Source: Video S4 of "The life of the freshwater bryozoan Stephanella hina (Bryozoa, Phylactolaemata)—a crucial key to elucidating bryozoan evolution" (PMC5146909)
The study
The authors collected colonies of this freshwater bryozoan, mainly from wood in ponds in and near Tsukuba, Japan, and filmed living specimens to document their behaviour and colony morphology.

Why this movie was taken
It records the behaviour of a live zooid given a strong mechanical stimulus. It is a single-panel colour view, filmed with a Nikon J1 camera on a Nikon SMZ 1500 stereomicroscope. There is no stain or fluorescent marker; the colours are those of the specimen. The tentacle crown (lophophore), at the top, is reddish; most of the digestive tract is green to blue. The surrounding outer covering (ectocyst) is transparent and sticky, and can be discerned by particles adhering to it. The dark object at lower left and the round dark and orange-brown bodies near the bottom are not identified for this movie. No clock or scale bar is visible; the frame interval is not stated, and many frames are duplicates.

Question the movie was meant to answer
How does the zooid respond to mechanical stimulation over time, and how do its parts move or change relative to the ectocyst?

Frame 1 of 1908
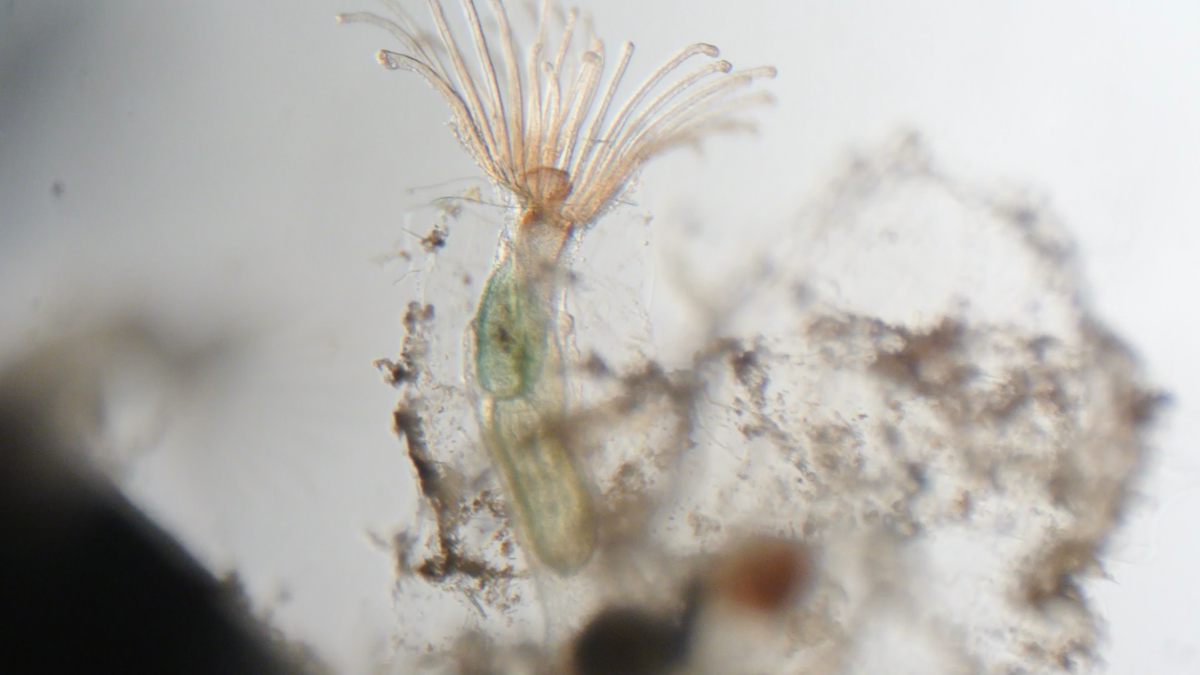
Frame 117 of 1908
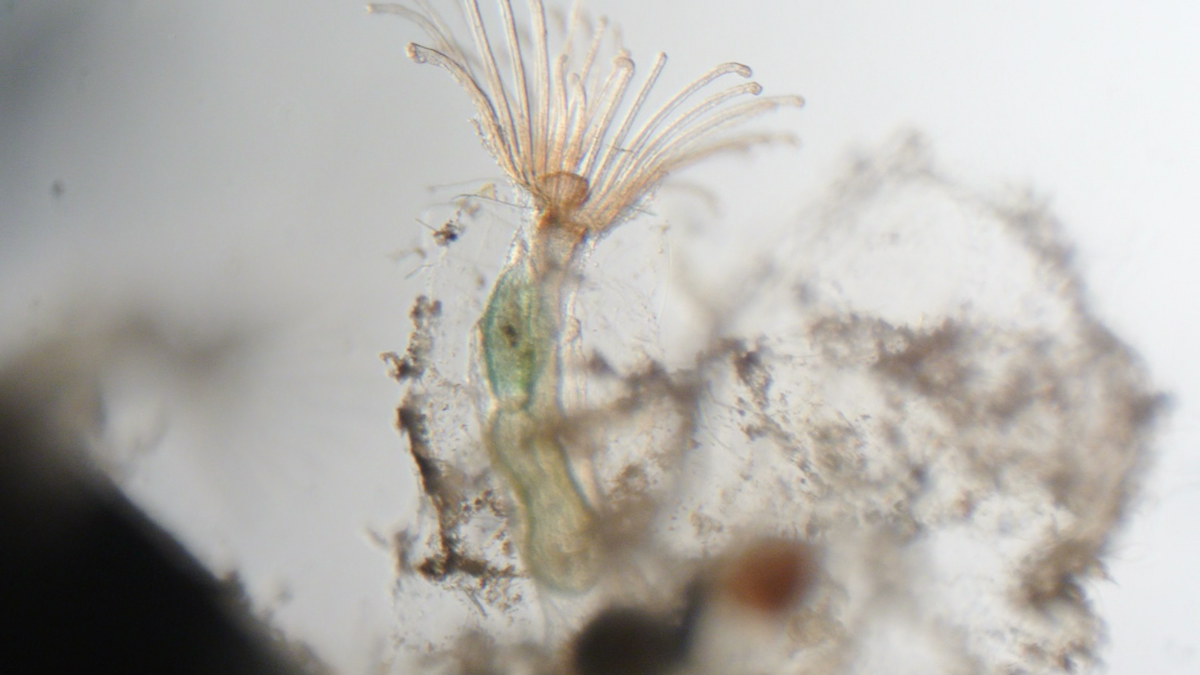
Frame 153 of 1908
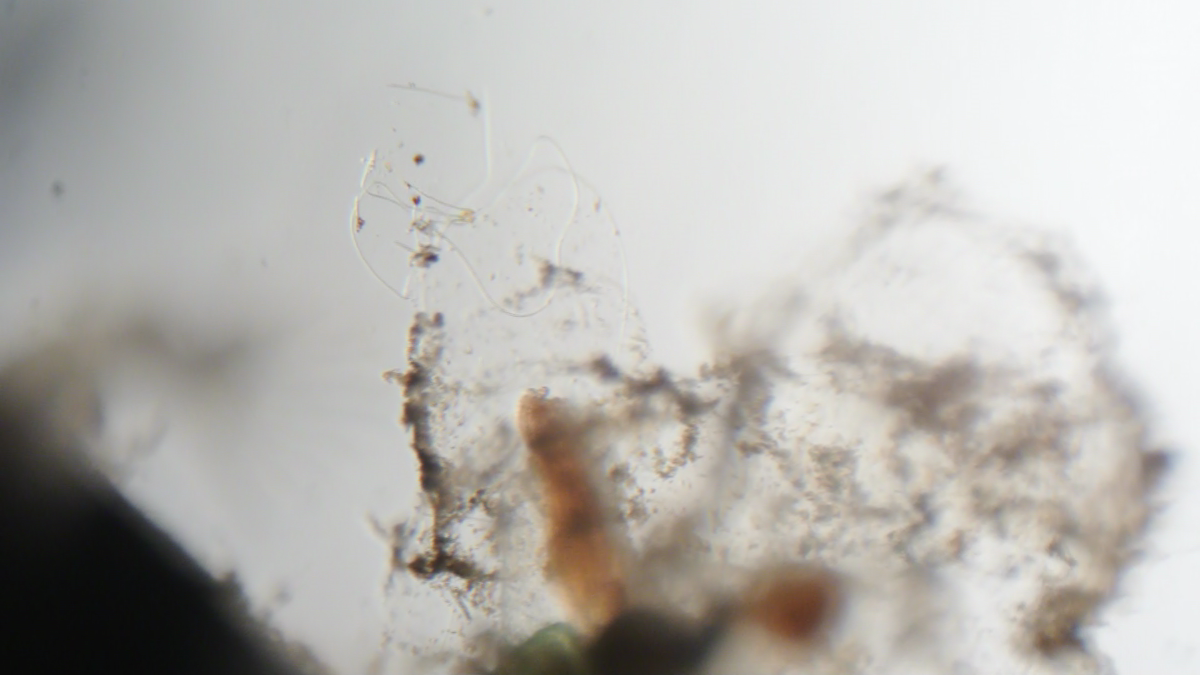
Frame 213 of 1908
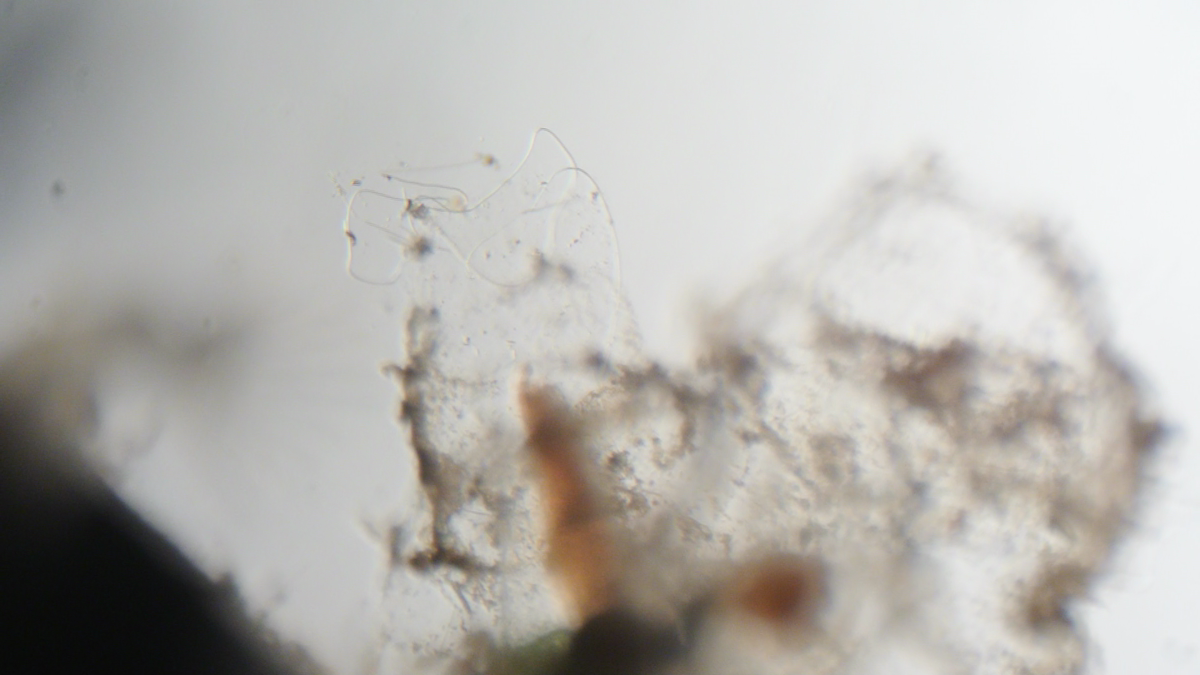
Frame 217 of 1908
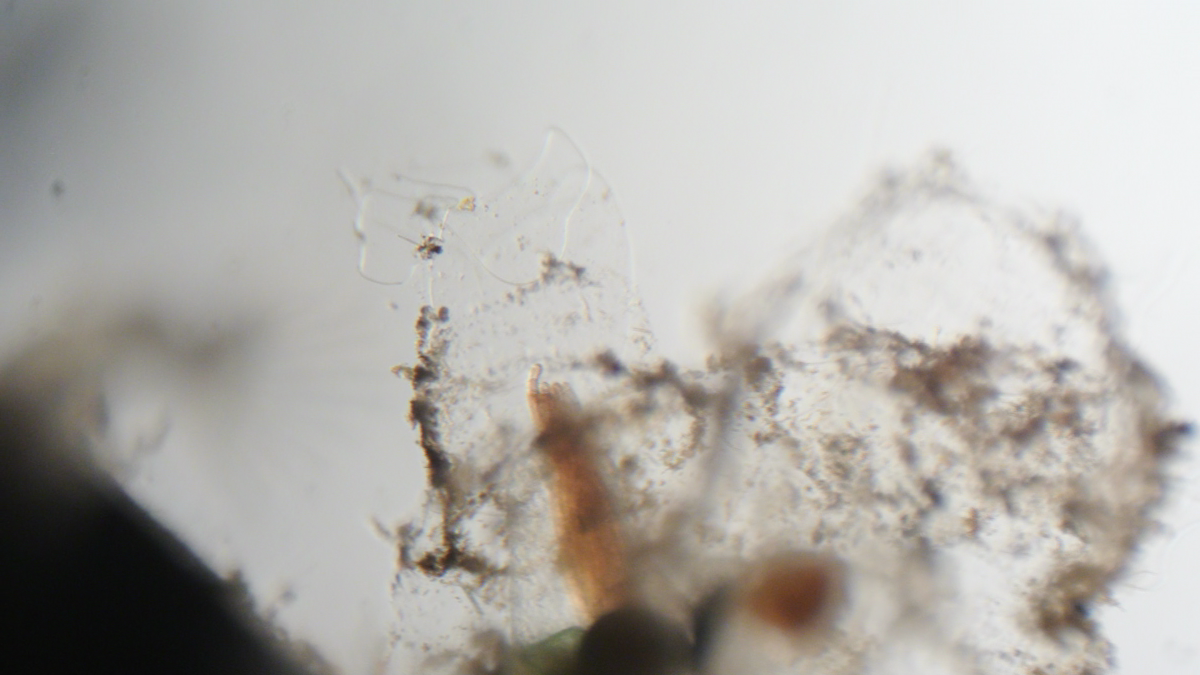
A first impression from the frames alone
A possible second, out-of-focus expanded crown that does not retract when the filmed zooid escapes. Seen: a soft brownish stalk arches from beside the dark object to a darker spot. Faint, regularly spaced lines radiate from that spot like a fan. The notes do not mention it. The arch is present in every sheet. Fan-like lines can be made out, faintly, both before the escapes and around frames 153-217 and 1197-1252, when the filmed polypide is fully withdrawn. Inference: this could be another zooid's crown on a curved trunk, defocused by depth. If so, the escape stayed local even though the sweep shook the shared surroundings, so neither water movement nor any colony link recruited this neighbour. It could instead be debris, algal filaments or another animal. If it belongs to another colony, it says nothing about conduction within a colony.

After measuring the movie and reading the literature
Blurred neighbour stays open while poked animal hides
One out-of-focus object that is very probably another moss animal keeps its tentacles spread through both of the times its poked neighbour snaps back into its tube, which fits the source paper's own statement that poking one animal of this species does not disturb those beside it.

What cannot be tested comes first. Nothing in this movie shows that the blurred object shares a colony with the filmed zooid, that the stimulus reached it, or that it can retract. The cause of its stillness is therefore unknown.

The object itself is real. Filtered frames show a curved stalk rising from the dark object, a dense hub and six to ten evenly spread rays. The rays travel with the specimen when the view shifts near frame 300, while sensor dust stays put, so they are not an imaging pattern. The form matches an out-of-focus tentacle crown, and blurred crowns in Video S1 look alike.

This one fan stays spread through 2 of 2 escapes. At the first, rays are seen at frame 145, smeared at 149 and back at 153, when the filmed polypide is already deep in its tube; at the second they are weak only at 1173 and 1193. The filmed zooid needs roughly 500 frames to unfold, so a full withdrawal should have been obvious. A brief twitch could be missed. The ray pattern before and after correlates at 0.94 and 0.86, against 0.84-0.96 for windows without an event and 0.53 for the 99th percentile of matched noise. The disturbance near frame 997 gives 0.79, but only 0.50 if no alignment is allowed. Two other scores failed: a presence score did not beat its control arc, and an image correlation did no better than a blank box.

Video S1 shows that a blurred crown's withdrawal can be seen. Its crown F persists while four scored zooids withdraw, then vanishes after the needle crosses it. S1 does not show strictly one-by-one withdrawal, however: between some sampled frames several crowns went together with the needle among them, and a second blurred crown behind F disappeared slightly before F. Sampling every ten frames cannot tell contact from spread. S7 has no visible neighbour to test and S12 has no tapping.

The authors already make the general point. They report that tapping single zooids had no effect on neighbours, devote Video S11 to it, and add that vibration and shaking often fail to recruit the colony. Their S4 caption describes only the main zooid. Figures 2, 3, 4 and 7 do not plot neighbour response.

The observation stands for one neighbour in one movie; its identity as a crown is likely; its meaning for colony communication is untested. It is an incidental second view of a result the source paper states outright.

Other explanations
1. Algal filaments, another sessile animal or debris fixed to the dark object: about 8%. For: it never retracts. Against: stalk-hub-fan form and ray spacing like the in-focus crown, and similar blurred crowns in S1. Not settled by any test of responsiveness.
2. Diffraction, compression or sensor pattern: about 1%. Against: the rays move with the specimen at the shift near frame 300 while sensor dust stays fixed.
3. Full collapse missed between kept frames: under 3%. Against: rays seen 4 frames before and 4 after the first needle frame, whereas the filmed zooid takes roughly 500 frames to re-open. A partial twitch in blurred frames 149, 173-type gaps (1173) or 1193 is not excluded.
4. Separate colony, or stimulus never reached it: open. It leaves the observation intact but removes any bearing on conduction within a colony.

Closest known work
PMC5146909 (source; opened): same species and same result, with a dedicated video; left over is only that one blurred neighbour in S4 shows it too. Citing its reference 50, it says stimulating one freshwater bryozoan zooid need not make others retract. PMC7654017 (opened in passages): S. hina anatomy with a diffuse body-wall nerve plexus; no neighbour test in the passages read. PMC4603689 (opened in passages): nervous systems of three other phylactolaemates; no tapping test in the passages read. Other search hits were seen as titles and abstract openings only; none was closer.

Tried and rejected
Angular spread and band-power as a 'fan present' score: failed against the control arc. 2-D template correlation: blank box 0.86 v fan 0.78, because fixed dust correlates with itself; the script then stopped with an error. Replaced by angular-profile correlation with no-event, noise and reversed controls. First hub track jumped to the stalk bend after the disturbance near frame 997 and was re-seeded. Hub lift as proof of active bending: not accepted, since refocusing can shift blurred objects. My first wording, that S1 zooids withdraw strictly one by one as touched: withdrawn after closer viewing.

